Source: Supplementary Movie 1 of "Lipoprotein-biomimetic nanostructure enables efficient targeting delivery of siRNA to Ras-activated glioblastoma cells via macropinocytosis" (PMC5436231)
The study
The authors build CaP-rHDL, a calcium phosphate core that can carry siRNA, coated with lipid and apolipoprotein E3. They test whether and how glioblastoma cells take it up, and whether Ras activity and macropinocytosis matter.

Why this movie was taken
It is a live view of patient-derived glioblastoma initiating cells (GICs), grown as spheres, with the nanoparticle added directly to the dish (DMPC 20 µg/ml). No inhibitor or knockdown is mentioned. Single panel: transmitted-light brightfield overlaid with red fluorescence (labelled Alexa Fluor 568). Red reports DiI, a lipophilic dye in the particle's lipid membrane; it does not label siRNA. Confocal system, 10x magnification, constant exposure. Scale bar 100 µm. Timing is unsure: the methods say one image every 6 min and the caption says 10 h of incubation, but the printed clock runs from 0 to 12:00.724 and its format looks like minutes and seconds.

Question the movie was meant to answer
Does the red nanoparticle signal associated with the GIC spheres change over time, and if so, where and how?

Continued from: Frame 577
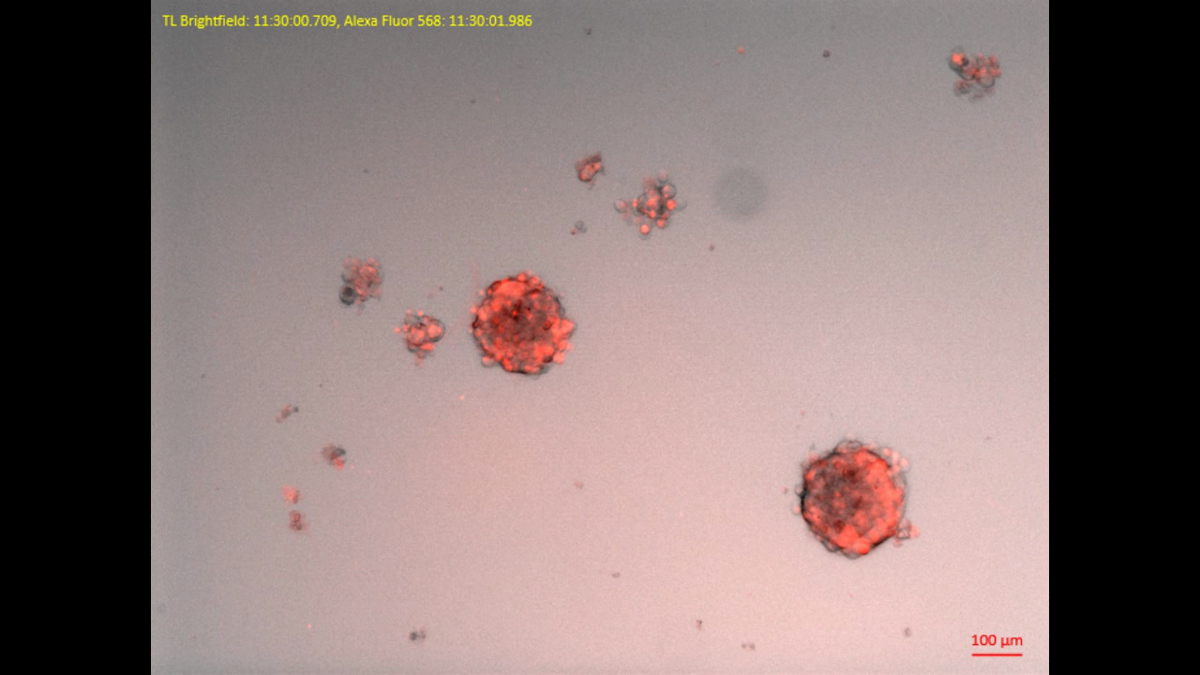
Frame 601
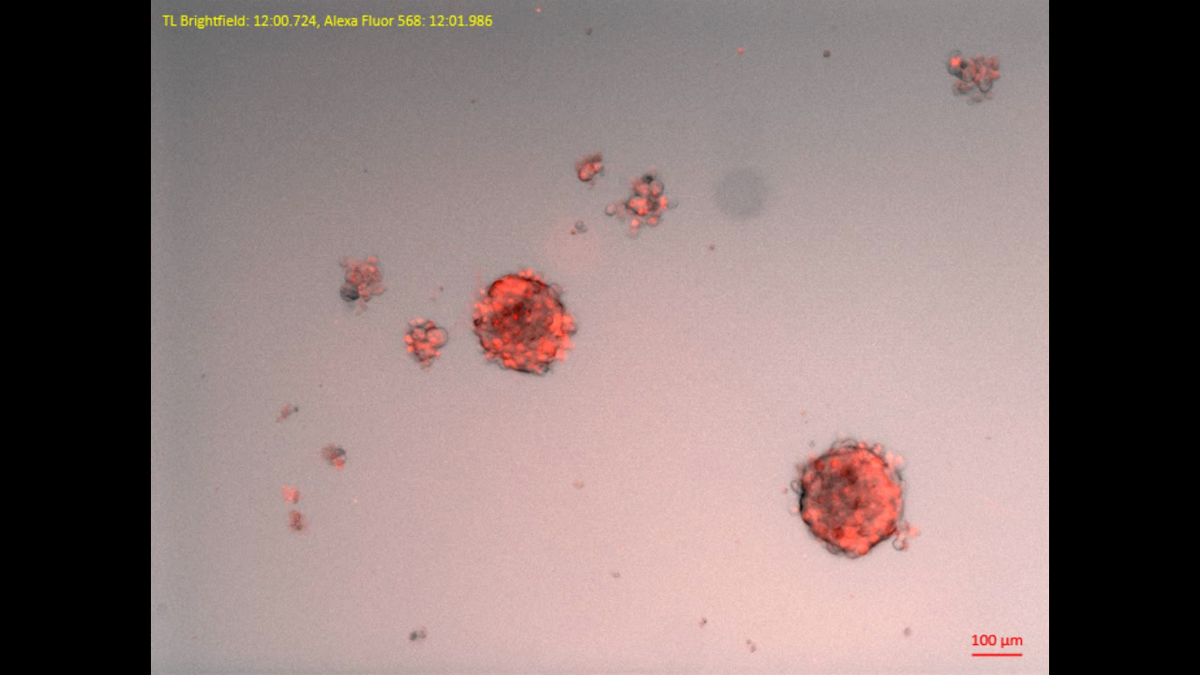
The glioblastoma cells retain their particle lipid through this last half hour but show no clear further gain. In the central sphere, one flank patch brightens within 12 minutes and then fades while a dark spot appears on the opposite margin, and the outlying sphere's patches also rearrange. Slight turning or cell movement explains this better than uptake and rapid loss. The lobed cluster nearest the central sphere rounds up, while one farther out shifts about 20 µm and exposes a dark, weakly labelled cell or fragment, so cohesion still fluctuates and capture stays unequal.

The clock passes 11:54 before its final label, so that label means 12 hours. Over that time, sphere-associated DiI appears first as foci in outer cells, then rises over the whole projected face. The middles look dark mainly because they transmit little light: DiI over them ends at roughly three-quarters of the brightest zone, from cells at unknown depth. Half of the net gain after 84 minutes is reached by about 3.5 h and three-quarters by about 5–5.6 h, so uptake slows. Few areas reach the display ceiling, so fewer available particles, receptor saturation or loss balancing entry are likelier reasons than display limits. Sustained binding and endocytosis or macropinocytosis would fit, but the movie cannot distinguish them, prove internalisation or show siRNA delivery.

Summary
Glioblastoma cells in floating spheres accumulate lipid from the added nanoparticles, first where cells face the medium. LDL-receptor endocytosis takes up other apoE3 nanoparticles in glioblastoma cells (PMC5609152), and heparan sulfate binding and macropinocytosis are further candidates, but no route is identified here. At 0 h, the DiI haze is at the display ceiling over spheres and medium alike; most of it is lost within the first hour, too fast and too regionally to be cellular clearance. By 54 min, discrete foci remain on the spheres and some clusters. By 1 h 42 min, the central sphere has a beaded rim of labelled outer cells, and by 2 h 48 min the outlying sphere and several clusters are gaining signal too. By 3 h 48 min a small labelled cluster has attached to the central sphere, and by 5 h 06 min dense foci cover much of that sphere's visible face. Gain then slows: half of the rise after 84 min is reached by about 3.5 h and three-quarters by about 5–5.6 h. Later changes are mostly turning and rearrangement, with only a small further gain. The middles look dark because they transmit little light, yet DiI over them rises as well.

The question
Yes, sphere-associated DiI changes: after the initial haze fades, it rises over hours, first as foci at 54 min, then as a rim at 1 h 42 min, then as dense patches at 5 h 06 min and broad labelling at 12 h. The medium dims slightly meanwhile, so haze cannot explain the gain. The movie answers clearly that signal accumulates and slows, partly where, and not how. Outer cells label first, but from about 2 h 48 min signal over the middles rises too, ending near three-quarters of the brightest zone. It may lie on the near or far surface, so penetration is unproven. The study's 3D model of a much smaller sphere at 3 h places DiI both around and between nuclei, but cannot stand for these larger spheres. Binding, internalisation and dye transfer look alike at 10x, and no inhibitor, free-dye control or siRNA label is shown.

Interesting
Neighbouring cells label unequally: at 5 h 06 min and 12 h, bright lobes sit beside grey ones. Receptor levels, Ras-driven macropinocytosis or viability could differ. I am confident of the unevenness, not its cause; sorting bright and dim cells for receptor, Ras-GTP, dextran-uptake and viability assays would test it.

The initially smooth spheres and clusters become rough, with rounded cells or blebs protruding by 12 h. This could reflect weakened adhesion, motility, or stress from particles or imaging. The change is clear and its cause unknown; untreated and unilluminated controls with cadherin and caspase reporters would help.

The small cluster joins the central sphere and does not separate again, although its region later bulges and its cells become hard to trace. Merging could carry labelled cells into a sphere, mimicking uptake. Adhesion is likely, mixing uncertain; two differently labelled sphere populations, imaged in three dimensions with and without cadherin blockade, would test this.

A thin strand links the central sphere to the lobed cluster on its other side from about 72–84 min, and carries DiI from about 6 h. It could be a membrane protrusion of the kind that joins tumour cells (PMC7226329) or a matrix thread; actin and membrane reporters at higher magnification would decide, and show whether particle lipid moves along it.

